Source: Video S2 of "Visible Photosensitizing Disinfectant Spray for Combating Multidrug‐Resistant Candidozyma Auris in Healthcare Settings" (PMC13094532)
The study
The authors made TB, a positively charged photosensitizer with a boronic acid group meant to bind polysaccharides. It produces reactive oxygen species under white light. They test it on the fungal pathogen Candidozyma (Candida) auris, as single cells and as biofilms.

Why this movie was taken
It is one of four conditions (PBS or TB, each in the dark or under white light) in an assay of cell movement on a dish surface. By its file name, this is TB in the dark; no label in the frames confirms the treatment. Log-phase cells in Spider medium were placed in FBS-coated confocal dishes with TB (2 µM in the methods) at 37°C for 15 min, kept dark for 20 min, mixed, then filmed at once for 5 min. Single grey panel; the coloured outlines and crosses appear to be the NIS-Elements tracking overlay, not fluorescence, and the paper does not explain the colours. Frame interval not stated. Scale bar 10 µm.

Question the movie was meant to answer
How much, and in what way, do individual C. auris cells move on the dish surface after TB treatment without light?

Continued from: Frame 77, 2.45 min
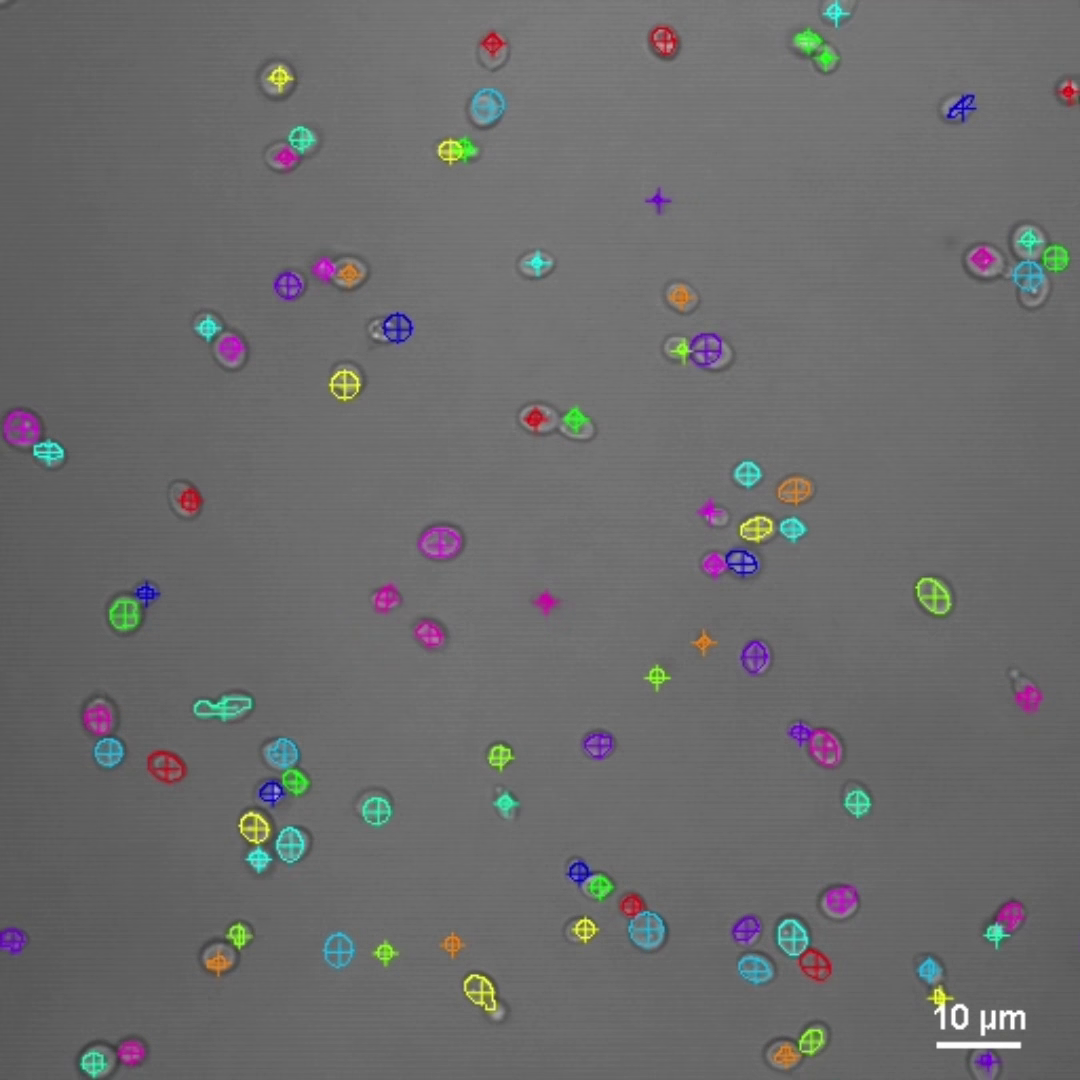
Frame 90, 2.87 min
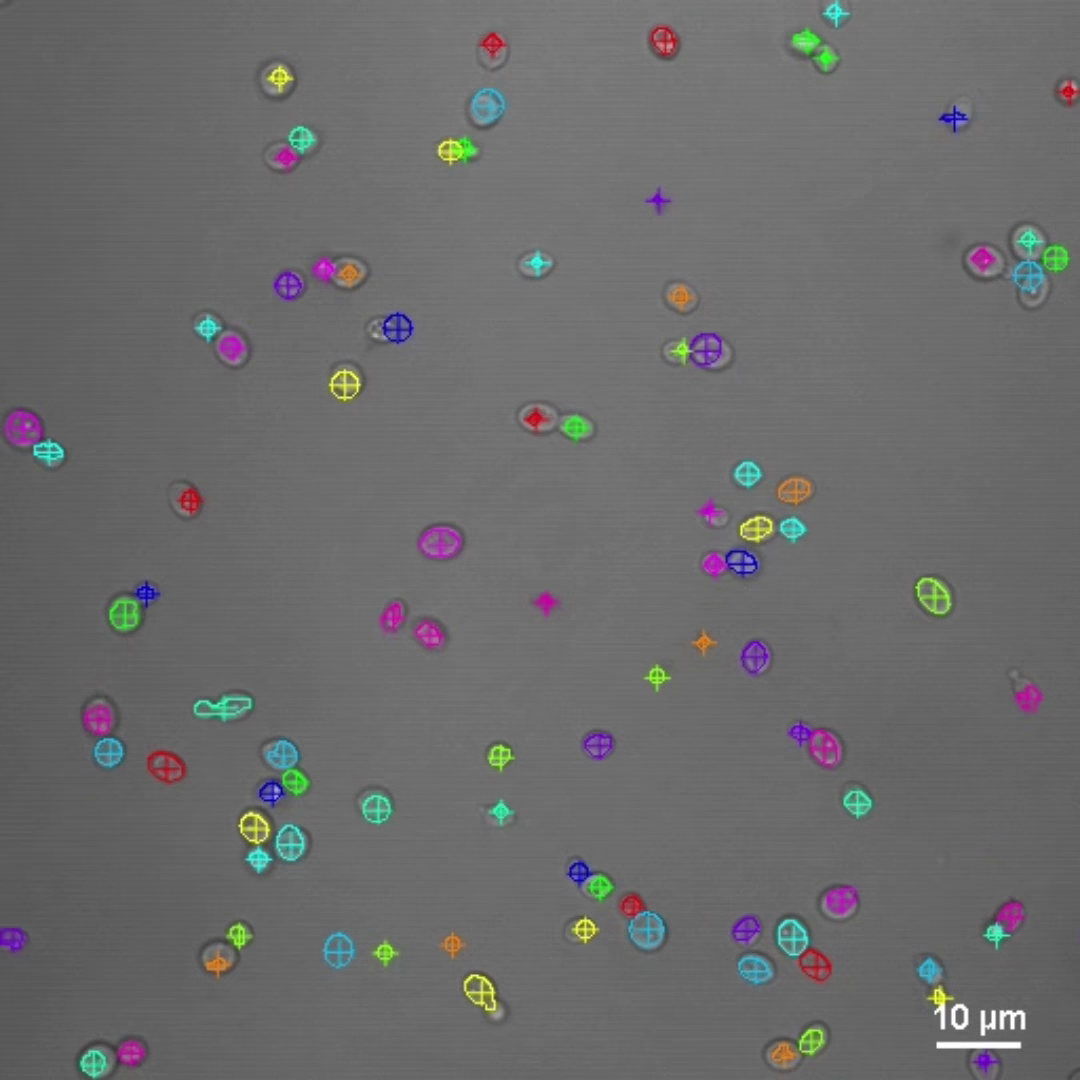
The cell that hopped comes to rest at a new place. The small mother with its bud moves a further 1.3 µm or so in the first step, in much the same direction as before, then stays local while its faint body turns upright and flattens again. Holding a new site after two steps of travel suggests that it was caught again by the serum coat, though still loosely enough to turn.

In that same first step, the upper cell of the close pair left of centre swings about 1.7 µm back toward its unmoving partner, then creeps nearly another half micrometre. Its direction again broadly matches the small cell's, which keeps a brief local flow in play alongside thermal motion. A narrow gap remains; a hinge on the glass or a loose tether would both fit.

In the joined pair above centre, the smaller cell levels, dips again and ends partly raised, staying joined throughout. This repeated reversal strengthens the rocking interpretation. The upper-right cell tips from flat to upright, its centre shifting about 1 µm, while its outline changes shape more than the cell does. The majority stays anchored, with no visible release in the dark.

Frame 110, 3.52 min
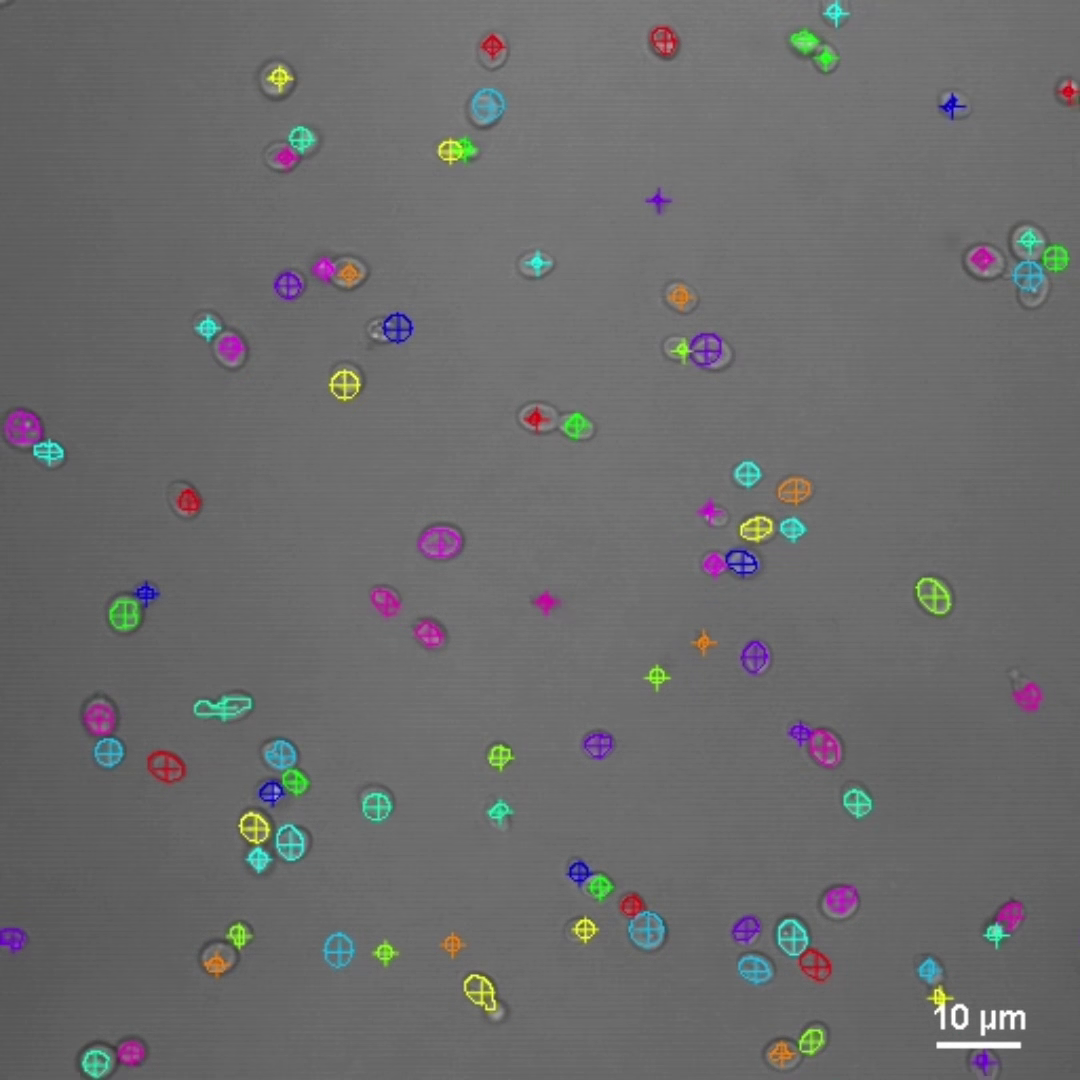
The least firmly held cell, the upper member of the pair left of centre, is again pushed through a wide excursion, probably by thermal motion. It wavers beside its anchored partner, with a broader, rounder outline, then jumps away and settles, a net shift of about 2 µm. The long axis of its outline now leans the opposite way, so it probably tipped and turned as it moved. Because it looks elongated even when well separated, elongation is not a sign of approach. The gap, now nearly 3 µm and approaching a cell length, makes direct wall-to-wall bonding unlikely; a compliant hold on the glass fits better, though an unseen strand is possible. A free yeast would typically have wandered about 7 µm by now, so its staying nearby supports confinement.

The upper-right cell shifts about 1.5 µm, mostly in one step, as it tips from upright back to flat, and the pair above centre briefly rocks. The small mother with its bud stays at its new place. Some outlines change within unmoving cells, so tracking still overstates motion. Most cells remain anchored in the dark.

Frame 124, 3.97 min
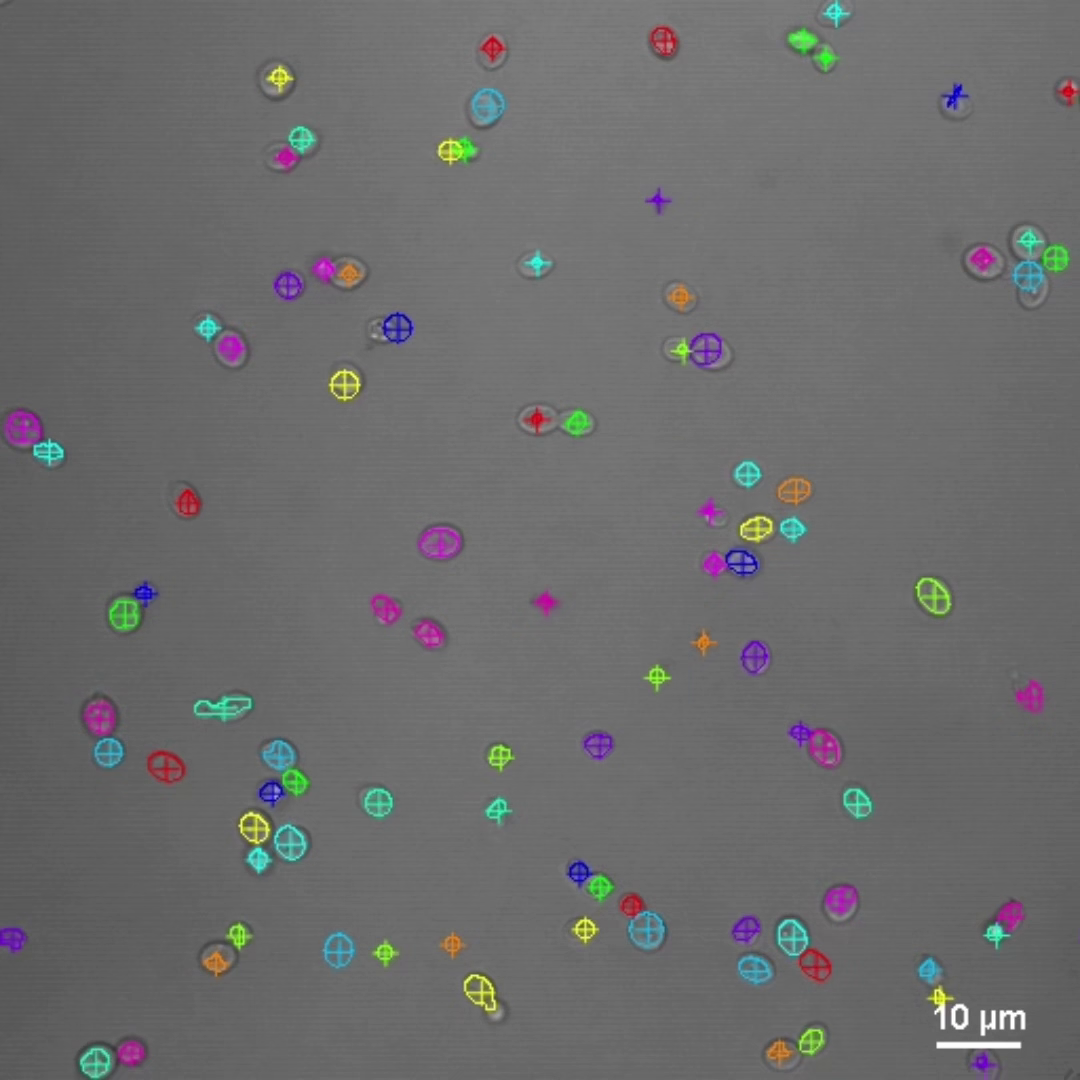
Attachment still confines the loosely held cells, and this interval is one of the quieter ones. The upper member of the pair left of centre drifts about 1 µm in small steps. This narrows the gap to its still partner only slightly, and the two do not regain contact. Midway its outline moves while faint cell contrast remains behind, so part of this shift is tracking error and the true excursion is probably smaller. A smaller movement after a large one fits random thermal forcing; it gives no sign that the hold has tightened.

The joined pair above centre rocks back toward level as its smaller cell rises by about half a micrometre, and it stays joined. The upper-right outline turns and shifts about 1 µm, but faint contrast remains below it, so I can't credit that movement to the cell.

The small elongated mother, having hopped earlier, stays at its new site, so it has probably been held again there, though its mark now hides most of it. Most other cells hold position, and none visibly detaches, so nearly four minutes into the recording the dark TB treatment shows no visible loosening of this population.

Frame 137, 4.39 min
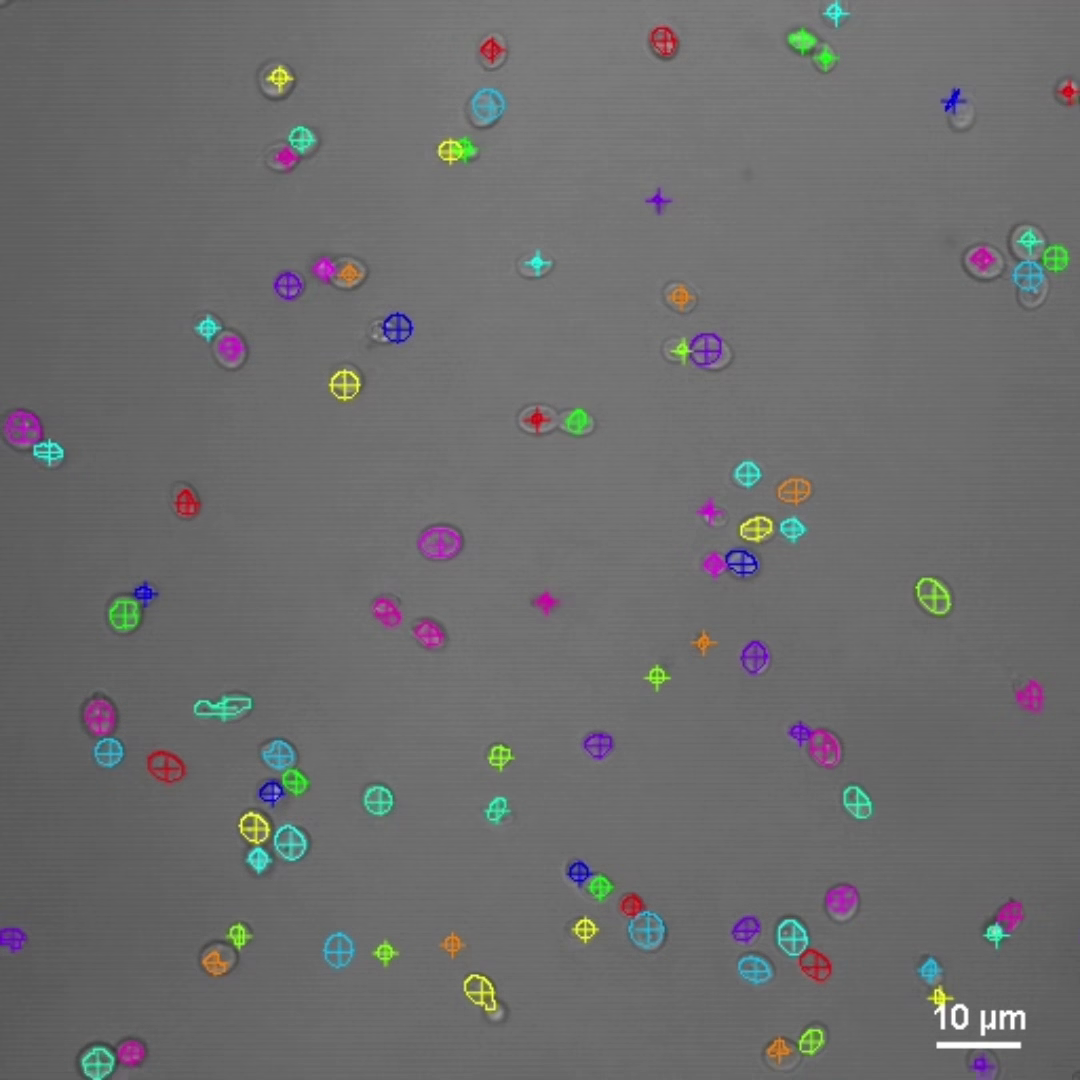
The population stays anchored, and even the loosely held cells are quieter than before. The upper member of the pair left of centre, the widest mover earlier, now shifts only a few tenths of a micrometre and keeps its distance from its partner. A free yeast would typically diffuse 2–3 µm in these 25 seconds. Its hold may have gained a second contact, or it may simply be resting against the surface between thermal excursions; one quiet spell cannot tell these apart, and its long still periods before earlier jumps favour the second.

The upper-right cell remains the most mobile. Its faint body now lies clearly below and to one side of its mark, about 1 µm from where it was and turned from flat to upright, while the mark moves only about half that. Tracking often overstates motion, but here it understates it.

The small elongated mother stays at the site it hopped to; its outline lengthens slightly, but the mark hides too much of the body to call this a tilt. No tracked cell visibly detaches.

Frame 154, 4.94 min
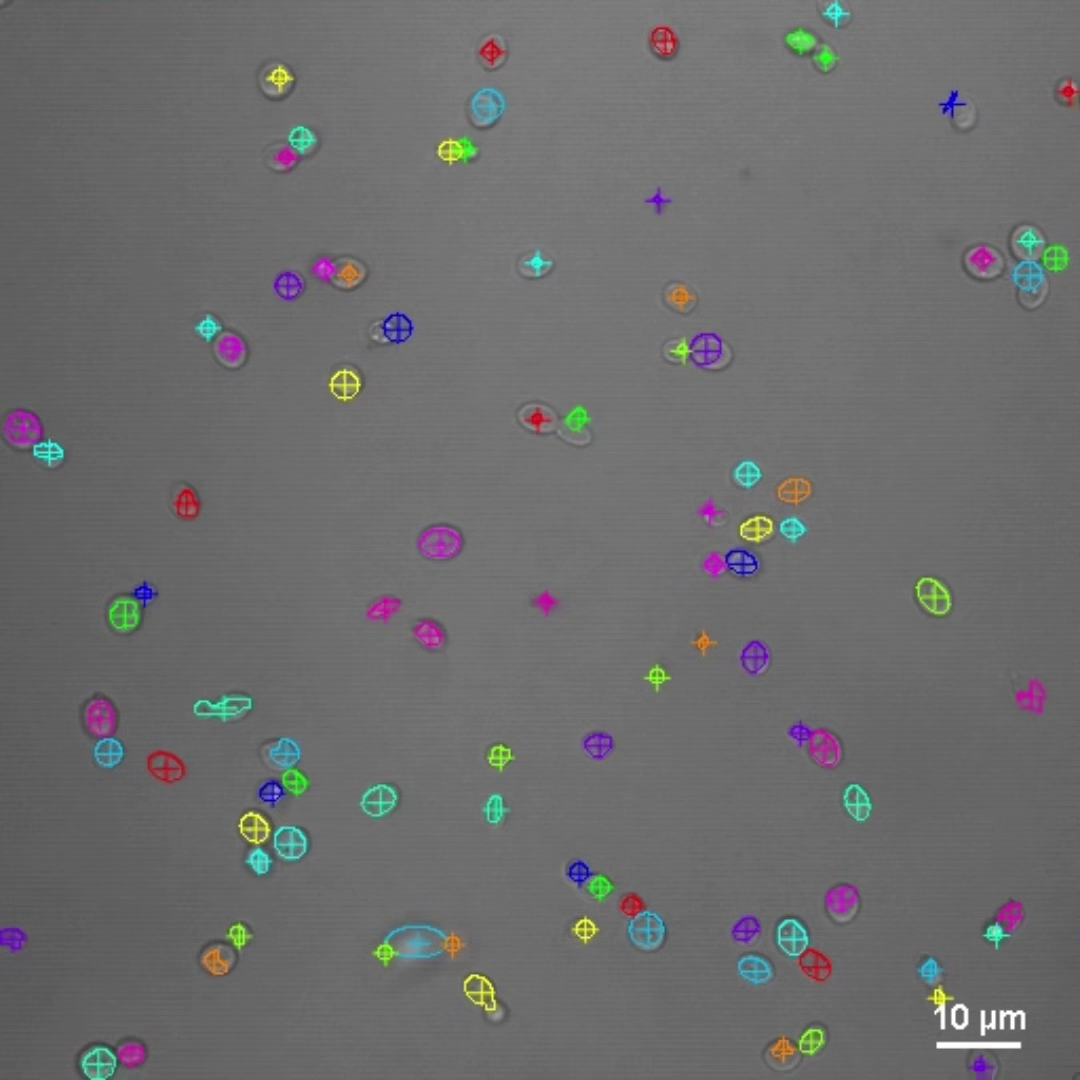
A loose body comes down out of the fluid near the lower left-centre, while the anchored population stays put. A pale, blurred patch appears there, then a brighter, sharper body lies about 6 µm away one image later, as expected of a suspended yeast settling toward the focal plane while drifting sideways. It is most likely a newcomer: the outline that jumps about 9 µm onto it had been sitting on glass with no visible cell since the start, so nothing detached from that spot. Diffusion alone would give only 1–2 µm between those two images, so flow probably carried it. The jump is one track capturing a new cell and must not count as migration.

The quiet spell elsewhere ends, favouring resting between thermal excursions over a tightened hold. The upper cell left of centre nearly meets its partner, then swings back about 2 µm. The smaller cell above centre dips about 1 µm, still joined, while its mark barely follows. The upper-right cell tips flat and upright again without travelling far. The outline of the small elongated mother turns upright, but the body is too hidden to confirm it. After five minutes, motion with TB in the dark is mostly confined rocking.

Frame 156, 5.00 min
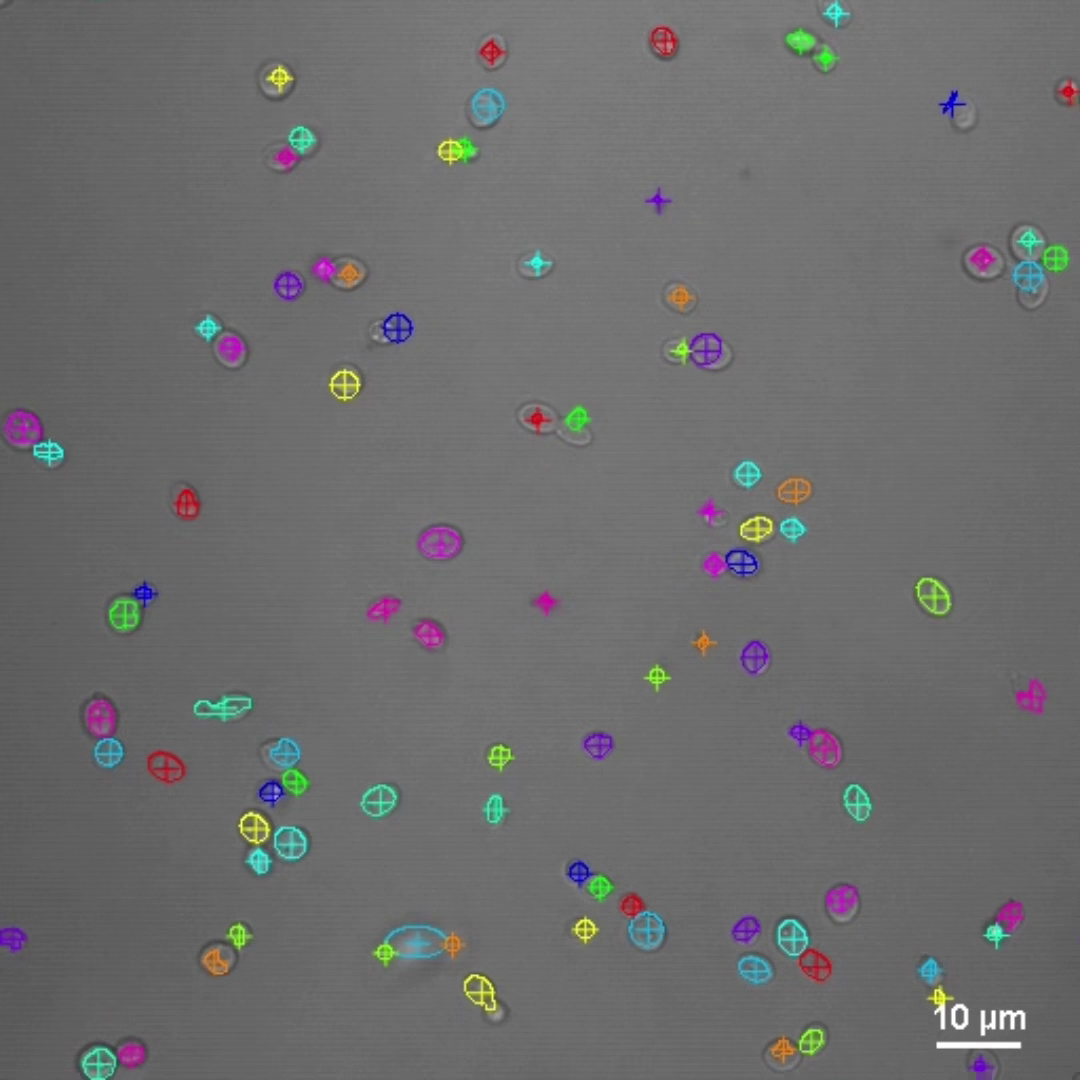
Nothing biological can be read from these last 3.6 seconds, because they hold a single image: no cell changes position, shape or attachment, and the blurred body near the lower left-centre stays exactly where it was. The recording refreshes only about every 8 s and the last refresh was at 4.94 min. The pause is therefore not renewed quiet among the loosely held cells, nor evidence that the new arrival has settled.

Over five minutes in the dark with TB, most cells stay anchored while a handful rock, turn or swing within a few micrometres, probably driven by thermal motion, and one hops about 4 µm in two steps and stays there. I see no directed migration and no visible detachment from the glass. Whether TB binding changes the strength of attachment can only be judged against the PBS movies.

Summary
*C. auris* has no motility machinery, so adhesion decides how far thermal motion can carry each yeast. Most hold position: of 52 cells whose contrast could be matched from 0.42 to 5.00 min, 47 end within half a micrometre of their start, consistent with attachment to the serum coat. A handful are weakly held. The upper cell of the pair left of centre has left its partner by 0.39 min, meets it again by 0.71, separates again by 1.35, and ends about 3 µm from its start while the partner never moves. The joined pair above centre rocks repeatedly without separating. The upper-right cell tips between flat and upright with little net travel.

The small elongated mother with a bud turns about its own middle until 2.42 min, then hops about 3 µm at 2.45 and another 1.3 µm in the next image, and stays there. This looks like release and recapture rather than a fixed pivot.

At 4.94 min a blurred body settles near the lower left-centre. The outline that captures it had marked bare glass since 0.00, so this is an arrival, not a departure. The recording refreshes only about every 8 s, and the last 3.6 s are one held image.

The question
The movie answers this well for most cells: they show no net movement over five minutes, and a few rock, turn, swing or hop by 1–4 µm (compare 0.00, 0.71, 2.42, 2.45, 3.97 and 5.00 min). The movement is mostly reversible, fitting thermal motion of cells with unequal adhesion, without evidence of active migration. Tracks are unreliable for exact distances: marks slide inside still cells, several mark glass with no visible cell, the upper-right mark sits nearly 2 µm off its cell at the end, and the roughly 9 µm jump at 4.94 min is a change of identity.

The supplement names this condition as TB spray in the dark. The PBS dark movie looks much the same: 51 of 56 matched cells stay within half a micrometre, and a few rock or swing about a neighbour. TB binding without light therefore produces no obvious change in movement here. This is one field per condition, and cells that travel beyond about 1.7 µm or lie under their marks could not be matched, so a modest effect could be missed.

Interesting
1. Adhesion may be uneven within a budding pair. Above centre, the larger cell shifts by no more than about 0.3 µm while the smaller one dips and rises by up to about 1 µm. The bud wall may carry fewer adhesins or simply not touch the glass. The rocking is clear; the cause is a guess. Imaging labelled adhesins and bud scars, with interference reflection to show contact, would test it.

2. One cell turns in place, hops, then stays. The 4 µm hop at 2.45 min is clear, and the upper cell left of centre jumps in the same two steps in a broadly similar direction. A thermal release and recapture would fit, but so would a brief local flow. Faster recording with tracer beads, and cells lacking Scf1 or Als4112, would separate them. In other work Scf1 binds surfaces through exposed cationic residues (PMC10735027), so it would be worth asking whether positively charged TB competes for the same contacts.

3. Arrivals can pass for movement. One cell lands here at 4.94 min, and in the TB-plus-light movie several blurred bodies settle into marks that had waited on bare glass. If such captures enter the path lengths, they measure settling rather than mobility. Recounting only cells present from the first image, with z-stacks to follow landing, would show how much of any difference between conditions remains.

